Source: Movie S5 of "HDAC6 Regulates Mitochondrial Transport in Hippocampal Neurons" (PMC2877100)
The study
The authors use cultured hippocampal neurons (rat, according to the methods for mitochondrial isolation) to ask whether the cytoplasmic tubulin deacetylase HDAC6, and signalling through Akt and GSK3β, have any role in the transport of mitochondria along axons. They apply drugs to the cultures and follow labelled mitochondria by time-lapse fluorescence microscopy.

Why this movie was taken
It covers the first hour after adding trichostatin A (TSA, 10 µM), a nonspecific histone deacetylase inhibitor. The same experiment also has a movie of the hour before the drug and one of the second hour after it. Mitochondria are labelled with MitoTurboRFP, delivered by lentivirus (red); nothing else is labelled. Single panel, widefield fluorescence, 63× oil objective, a segment of axon. One frame every 10 s, 360 frames; the printed clock runs from 00:00:00 to 00:59:49 (h:min:s). No scale bar is visible in the frames supplied, and the direction of the cell body is not stated.

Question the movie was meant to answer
How do mitochondria in the axon behave during the first hour after TSA is added, in terms of how many move and how fast?

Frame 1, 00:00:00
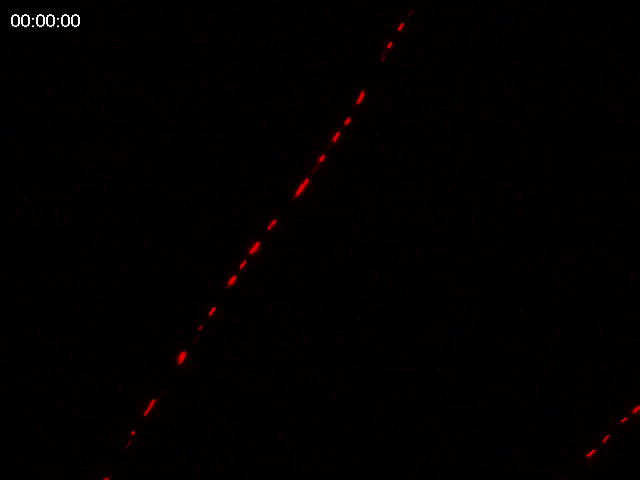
The axon keeps its distant stretches supplied with ATP and calcium buffering by distributing mitochondria along its length. From other work, kinesin-1, coupled through Miro and Milton/TRAK adaptors, carries them toward the terminals along microtubules [PMC4930613], and dynein carries them back toward the cell body. At any moment most axonal mitochondria are usually parked, while a minority run, pause or reverse.

TSA tests whether deacetylases restrain this traffic. HDAC6 removes acetyl groups from α-tubulin, and TSA-treated cells have been reported to show stronger kinesin-1 binding and faster movement, so inhibition could plausibly recruit more movers or speed them up. The link is disputed: in vitro, acetylation alone did not change kinesin-1 velocity or run length, and inhibitors may act on other proteins [PMC3411631]. TSA also blocks nuclear histone deacetylases, so it cannot single out HDAC6. Effects through transcription should generally take longer than direct ones.

At the start of the drug period, roughly twenty MitoTurboRFP-labelled mitochondria lie in single file along the main axon, as short rods aligned with its axis and separated by unlabelled gaps. Their separate, elongated form argues against gross swelling or fragmentation. Fainter, thin segments between the bright rods are probably slender or weakly labelled mitochondria. A second neurite carries a few more. One frame cannot show which are moving, and without the cell body's position, direction cannot be called anterograde or retrograde.

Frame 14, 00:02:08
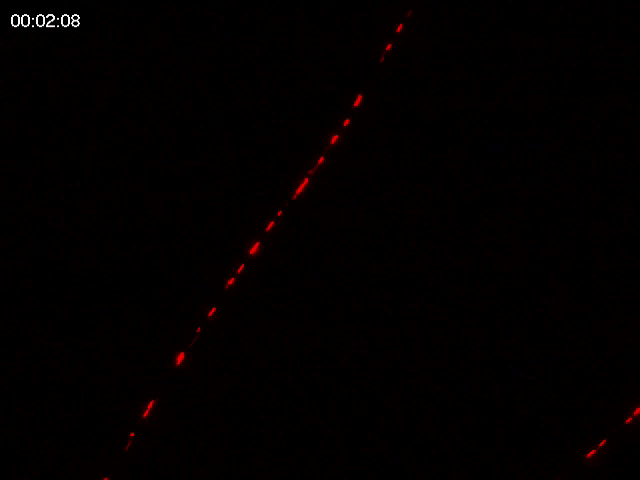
Most mitochondria along this axon stay parked two minutes into the drug period: nearly all the bright rods keep their order and approximate spacing, apart from a slight shared drift of the axon. They are probably held by static anchors such as syntaphilin, or simply lack engaged motors.

A few make short excursions. Near the middle of the axon, one rod lengthens slightly, then a small mitochondrion lies just beyond it, toward the longest rod. Either a small organelle that overlapped the rod pulled away, or the rod divided; the ten-second sampling and widefield blur cannot decide. In the second neurite, a mitochondrion closes on its neighbour, nearly touches it by about one minute, then partly backs away, as expected if opposing kinesin and dynein alternate or the organelle is loosely tethered.

No sustained run crosses the segment. This gives a largely stationary early state, too soon to attribute anything to TSA.

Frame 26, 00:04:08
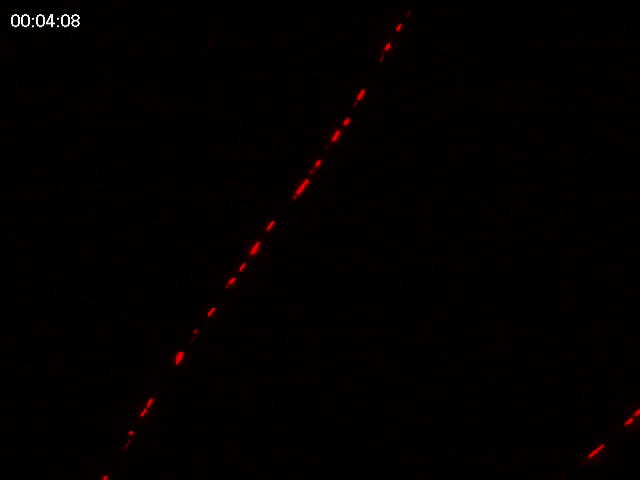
A small mobile mitochondrion now makes a stepwise run past parked ones, so the axon's microtubules and motors are carrying cargo even though most mitochondria stay put. The organelle that had appeared beside the mid-axon rod reaches the longest rod, is hidden against it for some tens of seconds, emerges on the far side by about 03:08, passes the next rod, and merges in outline with another by 04:08. This favours the earlier idea of a separate, overlapping organelle over a divided rod, though its identity through the overlap is inferred. One persistent direction suggests one motor type dominates, with pauses perhaps at crowded sites.

Near the axon's far end beyond these rods, another mitochondrion seems to enter and slip past a parked one in the opposite direction, consistent with bidirectional traffic. In the second neurite, the neighbouring pair now forms one continuous rod, through either fusion or end-to-end contact. Without a pre-drug count, none of this can be credited to TSA.

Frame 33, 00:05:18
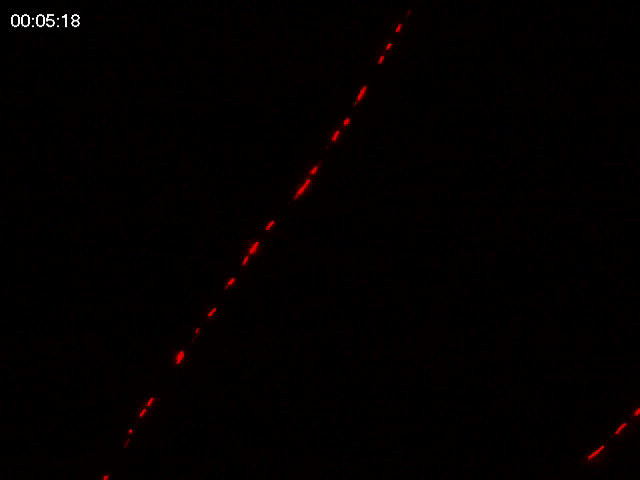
The runner continues its stop-and-go trip along microtubules. After pausing against the rod it had joined in outline, it leaves, leaving that rod short again, overlaps the next small mitochondrion at about 05:00 and reaches the following rod by 05:08, whose outline then lengthens. Its departure argues that the earlier merging was overlap, not lasting fusion. The brief stops beside parked mitochondria could reflect crowding or motor detachment.

Traffic also runs the other way. The mitochondrion that entered from the far end emerges past its parked neighbour and halts just beyond it. A short rod beside the longest one creeps toward it, against the runner's direction, while another farther along edges up to its neighbour in the runner's direction. In the second neurite, the joined pair keeps its single outline. A third mitochondrion, which had briefly touched the one at the edge around 03:00, draws away from it and moves about its own length toward the pair, mostly after 05:08, probably on freshly engaged motors.

Most mitochondria remain parked. Several short moves alone do not show that TSA has increased transport.

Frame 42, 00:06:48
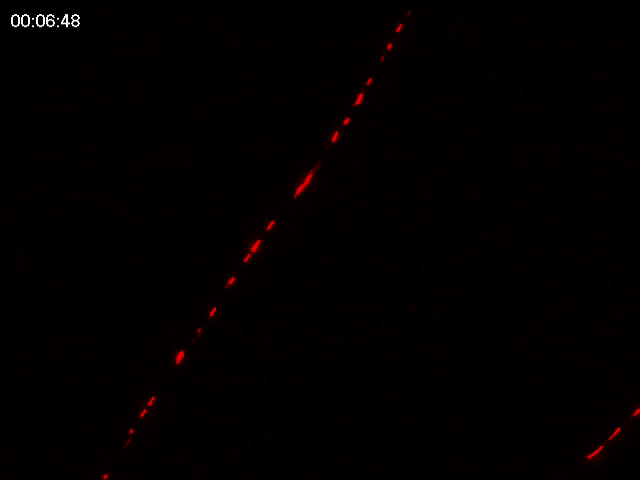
Two oppositely directed mitochondria pass each other on the stretch beyond the longest rod, while most mitochondria stay parked. The runner leaves the rod it had overlapped, which shortens by 05:38, and reaches the far-end entrant where that had halted. By 06:00 the outlines have exchanged: one body lies farther on in the runner's direction and leaves the visible axon by about 06:20, while the other slips away from its fainter neighbour in the entrant's direction, slowing as it nears the rod the runner left. The simplest reading is that the two slid past each other, presumably on opposite motor types, and that the entrant restarted as the runner passed. Whether the encounter triggered the restart is a guess, and an exchange of identity during the overlap cannot be excluded.

The creeping short rod joins the longest one in a single outline by 06:18, through overlap or fusion. In the second neurite, the joined pair stays one rod; the third mitochondrion holds its new place, then stretches toward the pair around 06:48. None of this yet shows a TSA effect.

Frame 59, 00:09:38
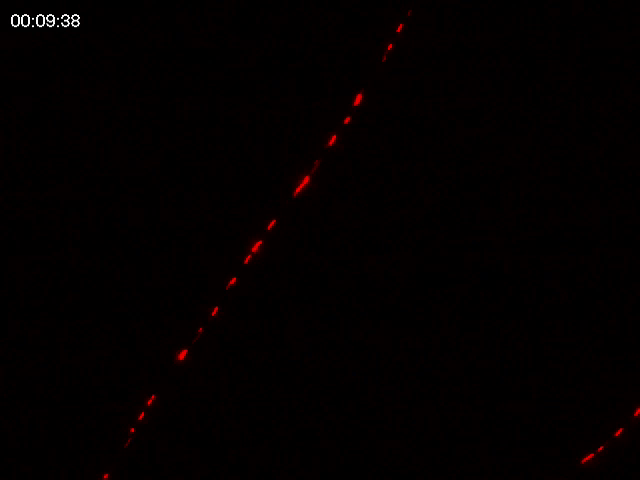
Transport along the main axon settles to a crawl: no organelle there makes a long run, and almost all mitochondria hold their places. The small one travelling against the runner's direction lingers, then closes on the next parked rod and joins its outline by 08:18. Nothing emerges on the far side by 09:38. It has probably slid alongside the parked organelle and stalled there, with its motors detached or blocked, although fusion is possible.

The longest mitochondrion also shortens from the end where the creeping short rod had joined, uncovering a dim segment behind it. Continued sliding over its neighbour explains this better than a stable end-to-end fusion, though contraction could look similar.

The second neurite sends a small mitochondrion past its neighbours. At 07:18 the third mitochondrion shortens as a small body appears between it and the joined pair; by 07:38 the body lies beyond the pair, having crossed in about twenty seconds, then is gone. The pair promptly separates into the long rod, which shifts away, and a small fragment that stays. The fragment probably corresponds to the partner that had joined, so contact without complete fusion fits, although fission is possible. Nearly ten minutes into the drug period, traffic is sporadic, with no visible rise.

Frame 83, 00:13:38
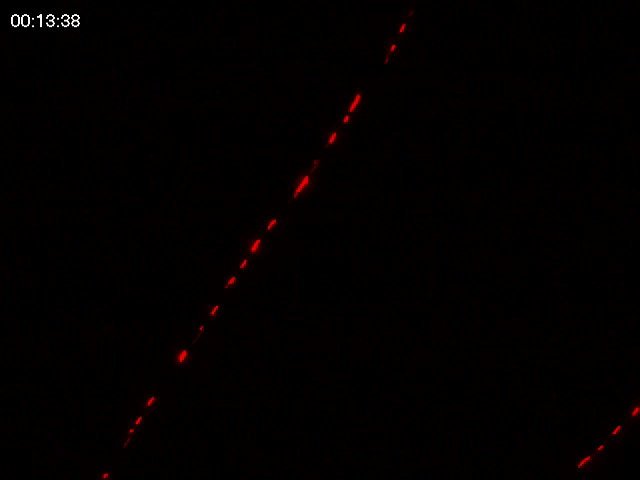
Small mitochondria now creep along the axon instead of running, while nearly all the larger ones hold still. The small organelle beside the mid-axon rod briefly touches it, then backs away, opening a clear gap by about 11:00 that widens until about 12:18. Nearer the end opposite the far-end entrant's entry, another edges toward its dimmer neighbour. Both move against the earlier runner's direction while their neighbours stay put, so axon drift is not the cause. Such slow, short shifts probably reflect briefly engaged motors, or opposing motors working against a tether.

The rod that hid the far-end entrant lengthens toward the longest mitochondrion between about 11:00 and 11:38, then stays long. This supports the stalled entrant sliding on alongside it, although stretching of a single or fused organelle would look similar.

In the second neurite, the long rod draws slightly farther from the small fragment. At nearly fourteen minutes, traffic is still sparse, with no visible acceleration under TSA.

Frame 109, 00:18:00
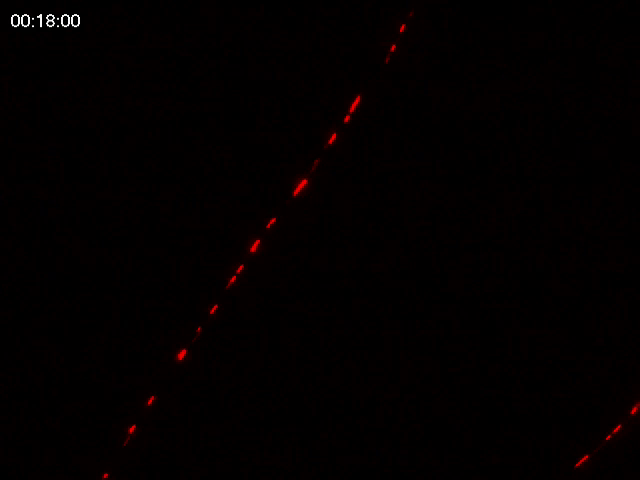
Two of the creeping mitochondria on the main axon close on their next neighbours, still against the earlier runner's direction, while nearly all the others stay parked. The small organelle that left the mid-axon rod inches on, mostly after 15:08, and almost abuts the next rod by 18:00. Nearer the end opposite the far-end entrant's entry, the other draws up to its dimmer neighbour and shares its outline by 16:30, staying so at 18:00; overlap or fusion could explain this. Such slow progress suggests weak or intermittent motor engagement.

The second neurite is livelier. The small fragment moves away from the long rod to its other neighbour, joins its outline around 15:48, then partly separates, suggesting contact without lasting fusion. Meanwhile the edge mitochondrion, the middle one and the long rod lengthen in turn at about 15:08, 15:48 and 16:30, then shorten. A mitochondrion probably ran past all three in the opposite direction to the fragment, though separate shape changes remain possible.

One probable run does not establish a TSA effect.

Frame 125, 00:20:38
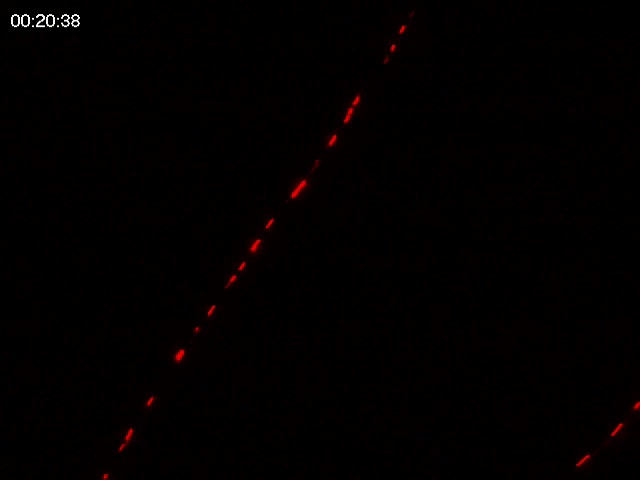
A mitochondrion probably slides out from beside the long rod where the far-end entrant had stalled, ending a rest of about twelve minutes. That rod is still long at 20:08, but by 20:38 it is short, and its small neighbour toward the longest mitochondrion has lengthened. This favours a restart after a long pause over lasting fusion, though fission of the long rod is possible. At nearly the same time another small mitochondrion enters from the opposite end, in the earlier runner's direction: it stands just beyond the creeping pair at 20:28 and touches its outline at 20:38. Elsewhere movement stays slow; the creeping pair inches on in the entrant's direction, while the organelle nearing the mid-axon neighbour backs off slightly, as expected of opposing or weakly engaged motors.

The second neurite carries two small mitochondria in quick succession from the edge past the middle one and the long rod. The first reaches the far side of the long rod by about 18:48; the second is then still leaving the edge and shows beyond the rod at about 19:18. Such closely spaced runs show that the track itself is open. The small fragment rejoins the middle one in one outline by 20:08. Most mitochondria remain parked, so a TSA effect is still not evident.

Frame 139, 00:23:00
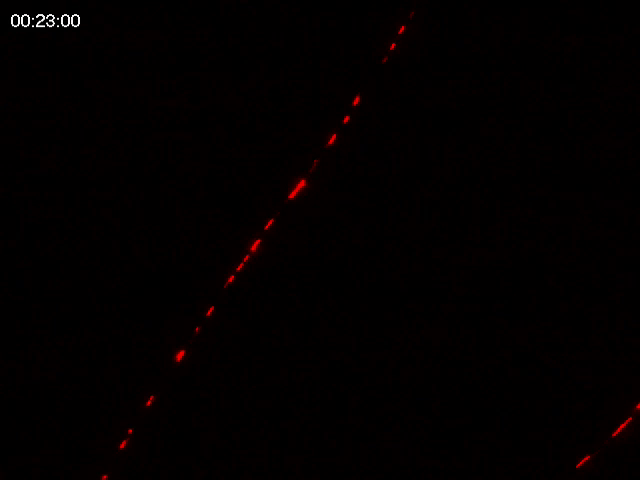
Two small mitochondria now travel in opposite directions along the same axon, so motors of both polarities are engaged while most organelles remain parked. The newcomer from the opposite end passes the creeping pair by 20:48, lies between two parked mitochondria at 21:00, pauses at the next bright rod until about 21:48, passes further rods and by 23:00 lies close to the brightest mid-axon rod. This is the most sustained run since the first one, and it can be followed in most of the gaps between parked rods.

The restarted organelle, probably the far-end entrant, continues the other way. Two rods successively brighten or lengthen then recover, and the longest lengthens at 22:38, favouring sliding over fission.

Near the opposite end, the creeping organelle slides on past its small neighbour, which reappears behind it in its old place; overlap during a slow passage explains this better than division. In the second neurite, the middle mitochondrion shortens, then lengthens toward the edge, perhaps as another organelle overlaps it. Traffic has picked up locally, but bursts this brief need not reflect TSA.

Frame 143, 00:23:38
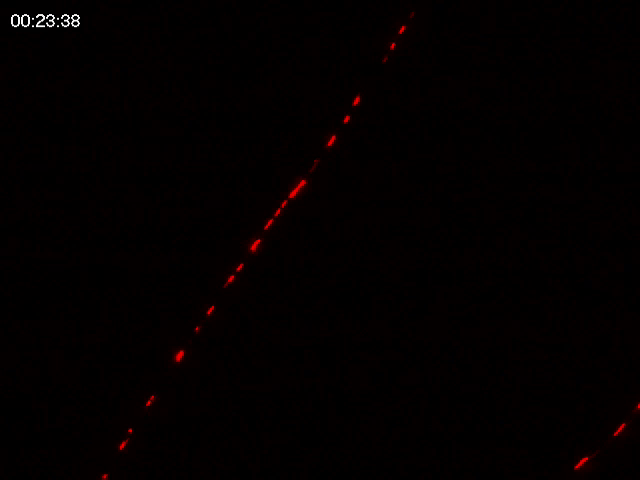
The two oppositely directed mitochondria probably pass each other between the mid-axon rods and the longest mitochondrion. The runner disappears against the brightest mid-axon rod by 23:08, lengthens it toward the longest mitochondrion at 23:18, and lengthens the next rod at 23:28. Meanwhile a small body, probably the far-end entrant, slides out of the longest mitochondrion's outline and stands beside it. By 23:38 two small bodies share the gap. The runner covered nearly equal distances in each preceding ten-second step, and the same pace puts it nearer the longest mitochondrion; the other body lies where the entrant's slower advance would take it. They have probably just exchanged order, although the reverse assignment or a divided runner could also produce two bodies.

In the second neurite, the middle mitochondrion starts long, appears as two bodies at 23:18, then shortens as the long rod becomes longer and thicker. This favours another organelle passing from the edge toward the long rod over repeated shape changes.

The parked organelles stay put, so the livelier spell reflects a few movers, not general mobilisation, and cannot be assigned to TSA.

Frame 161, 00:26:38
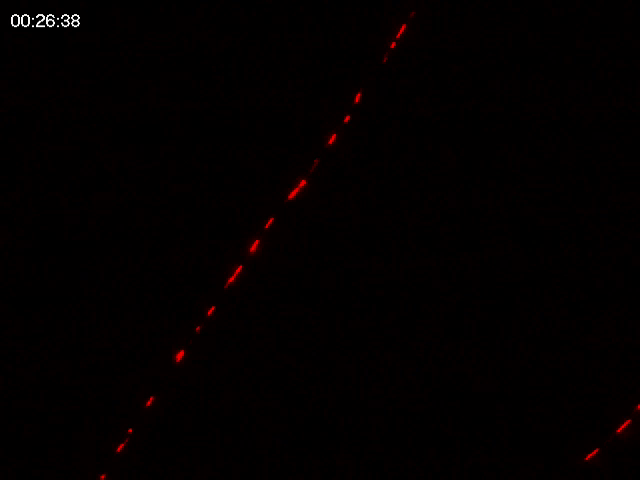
The two oppositely directed mitochondria now draw apart after passing on the same axon, so motors of both polarities can work side by side without displacing the parked organelles. By 24:08 both small bodies have left the gap. The runner overlaps the longest mitochondrion, shows beyond it at 24:38, clears the next three rods by 25:38 and lengthens a rod near the far end from 26:08, where its run stops. The far-end entrant goes the other way, lingering against one mid-axon rod and then the brightest one for over two minutes, then probably bridging the next pair by 26:38. This weakens the divided-runner reading, though identities through overlaps are inferred. The runner covers roughly three times the entrant's distance, mainly because the entrant lingers beside parked rods.

In the second neurite, a mitochondrion emerges beyond the long rod at 24:08, then is gone, supporting a passing organelle. The long rod, now shorter, steps edgeward around 25:00. Another small mitochondrion comes in from the edge by 25:48 and joins the middle one's outline at 26:00, lengthening it. Sustained movers remain few, so a TSA effect is still unproven.

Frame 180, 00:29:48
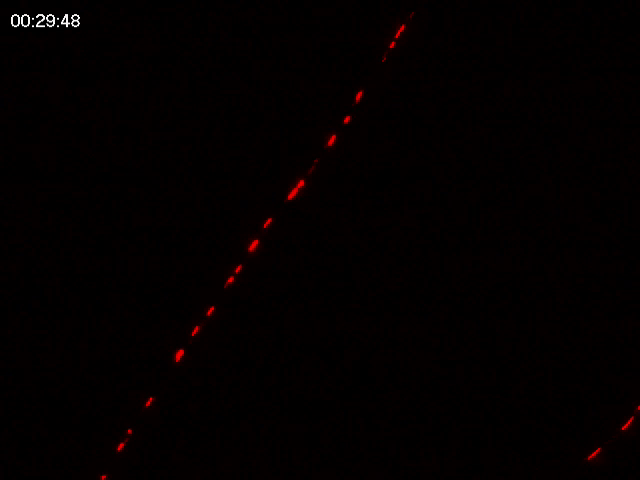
The far-end entrant keeps moving along its microtubules, passing parked mitochondria in the same direction until it slows beside a small one. By 27:08 the pair it had bridged separates into two bodies, with the nearer one still long. By 27:38 that rod has shortened and the next has lengthened, then thickened at 28:18. A body fills the gap beyond at 28:48, and from 29:18 the small mitochondrion there appears as a longer, brighter rod. This handover, with each parked outline recovering, again favours sliding over lasting fusion.

The earlier runner has probably stopped rather than left. The rod it reached near the far end stays long, shifts about half a rod length outward at 28:28 and returns by 29:28, so the newcomer either lies alongside it on intermittently engaged motors or has fused with it.

In the second neurite, the organelle that had joined the middle mitochondrion probably runs on: a small body stands between the middle and long rods at 28:00, the long rod extends around 28:28, and a body shows beyond it at 28:48, then is gone.

Halfway through the hour, most mitochondria stay parked. Traffic is somewhat more continuous than early on, but a few movers cannot establish a TSA effect.

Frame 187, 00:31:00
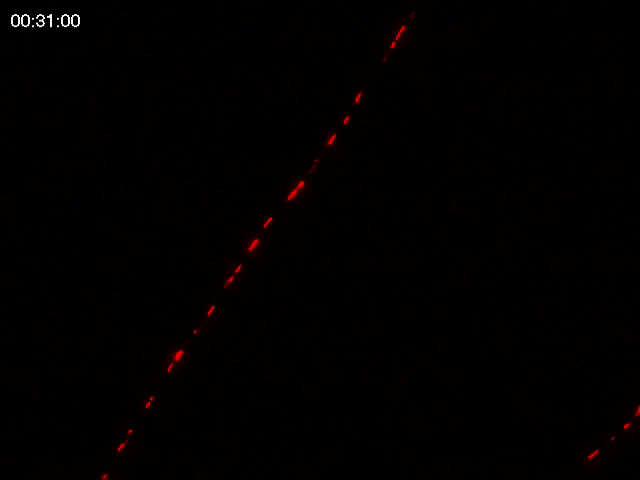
The far-end entrant resumes its run along the axon, ending its pause of more than half a minute beside the small mitochondrion. The joint outline stretches by 30:00 and splits by 30:18: a small, dim body stays in place while a rod moves on in the entrant's usual direction. That rod merges with the next bright mitochondrion by 30:38, is hidden against it at 30:48 and emerges beyond it by 31:00. The parked organelles keep their places, so the last stop was probably a motor pause during overlap, although fusion followed by division would look similar. This crossing took well under a minute, unlike its earlier lingering, as expected if the motors stayed engaged.

In the second neurite, small organelles set off edgeward. At 30:48 the long rod stretches toward the middle mitochondrion; by 31:00 it is shorter and a small body stands between them, probably having slid off it. At the same moment the middle one becomes compact as another body appears between it and the edge. This suggests that overlapping organelles are leaving both rods toward the edge, though fission is possible.

Most mitochondria remain parked: a few movers have restarted, with no general mobilisation under TSA.

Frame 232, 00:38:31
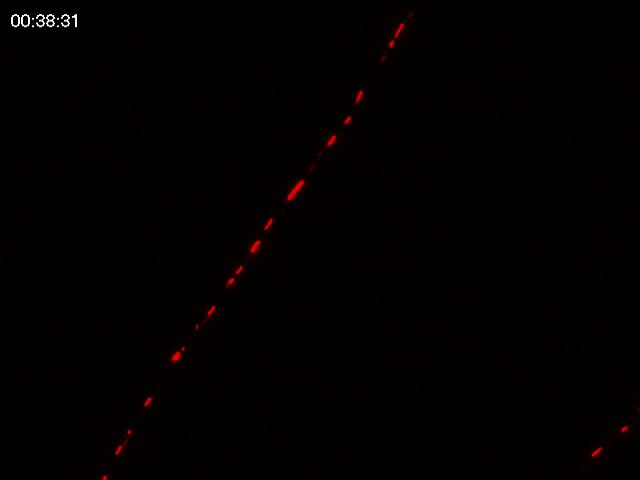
The far-end entrant leaves this stretch of axon, and the main traffic falls back to slow shuffling beside parked mitochondria. It passes the bright paired rod by about 31:38 and the creeping organelle's new resting place from 32:00, where it pauses for most of a minute. It stands beyond at 32:48 and reaches the end of the visible axon by about 33:00, about half an hour after it came in.

A small body then appears on the near side of the thick bright rod from about 34:08 and is distinct by 36:00, but stays close, so it is either an uncovered neighbour or a fission product on a tether. The dim mitochondrion the entrant left behind wavers to and fro without net progress, as expected of a loosely tethered organelle.

The second neurite carries small mitochondria edgeward, opposite to most of its earlier traffic. One appears beyond the long rod at 32:38, waits beside it, stands between the long and middle rods around 33:30–33:50, then is gone. Another passes both rods in about half a minute from 36:20, so its motors stay engaged; the long rod steps edgeward just afterwards. The edge mitochondrion fades from view, probably moving out. More than five minutes without a sustained run on the main axon argue against a steady rise in traffic so far.

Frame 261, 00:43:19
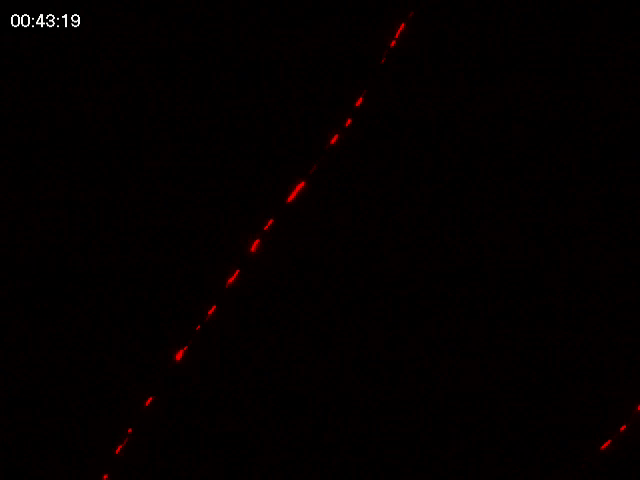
Mitochondria on the main axon mostly adjust their positions locally, and none makes a sustained run. The pair beyond the mid-axon rod, once bridged by the far-end entrant, draws together and shares one outline by 41:39, still joined at 43:19. End-to-end contact, partial overlap or fusion could explain this; without mixing of matrix contents, the frames cannot tell. The longest mitochondrion shows a notch at 41:01 and 41:39 that then closes; a similar notch appeared around 24:30, so it may be two abutting organelles rather than one, although a brief constriction is possible. No daughter leaves. The thick bright rod and its small companion shift slightly together, in the earlier runner's direction, consistent with a tether.

In the second neurite, a small mitochondrion comes in from the edge at about 40:00, stretches the outline of the middle one and then of the long rod as it passes, and is beyond both by 40:50. It crosses the visible neurite in under a minute, as expected of steadily engaged motors. The long rod then steps edgeward, against the passing organelle's direction, mostly between 41:01 and 41:39, probably on motors of its own.

Past forty minutes in TSA, most mitochondria remain parked, with no sustained rise in traffic.

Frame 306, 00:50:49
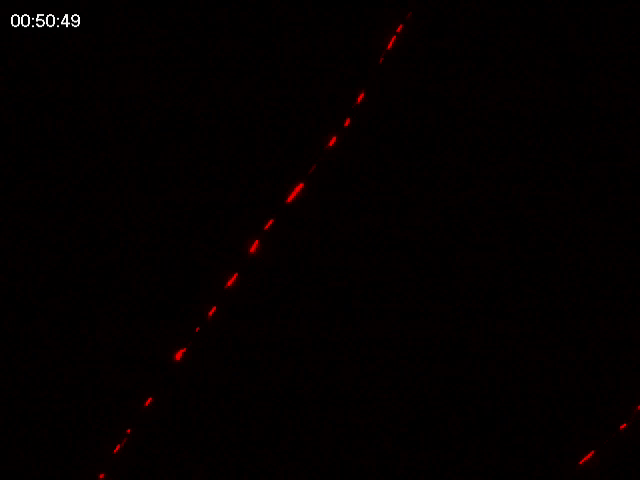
A new mover runs the whole visible length of the main axon in the far-end entrant's direction, ending the recent slow spell. It enters at the far end by about 44:30, emerges beyond the far-end group by 45:39, lies between the longest mitochondrion and its mid-axon neighbour at 47:01, is beyond the thick bright rod at 48:19 and reaches the opposite end by about 48:50. Crossing in little over four minutes with few pauses implies steadily engaged motors; this is the fastest full crossing so far. As it passes the far-end pair, the longer outline shifts from one partner's place to the other's by 45:19. The organelle that had joined there near 26:00 was probably nudged or drawn along, though fission with refusion could also explain it.

In the second neurite, an extra mitochondrion moves in from the edge, stands before the middle one at 44:39, passes it and reaches the long rod by 45:49. The long rod thickens, then lengthens and moves away from the edge, fastest before 47:01, reversing its earlier creep. Overlap or fusion with the newcomer, or a change in motor balance, could explain this. Most mitochondria remain parked, so one run does not show a TSA effect.

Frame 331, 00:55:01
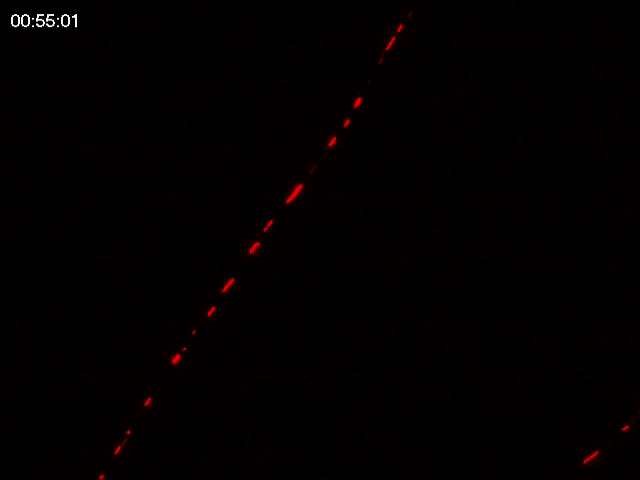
Another small mitochondrion begins a run along the main axon in the far-end entrant's direction. It enters at the far end at about 53:20, disappears against the far-end group for about a minute, emerges by 54:30 and by 55:01 overlaps the next bright rod, whose outline shifts as it arrives. The stop beside parked mitochondria again looks like a motor pause rather than lasting fusion.

The thick bright mitochondrion slides off the small companion beside it, moving in the same direction. Their notched outline persists to 52:09, but two bodies are clear by 53:01–53:40. The small body holds its place, so axon drift is not the cause. Renewed motor engagement or release from an overlap would explain this, though fission is possible. It weakens the idea of a tight tether between them. The dim mitochondrion nearby inches the same way, and the joined rod just beyond the mid-axon rod shifts as one unit, consistent with fusion or firm attachment.

In the second neurite, the edge mitochondrion disappears by 53:01. The long rod jumps edgeward at 51:40 and 52:20, by about a quarter of its length, recoils within ten to twenty seconds, and is displaced again at 55:01, while its neighbour stays still. Motors pulling against an elastic tether would behave this way. Most mitochondria remain parked after fifty-five minutes in TSA.

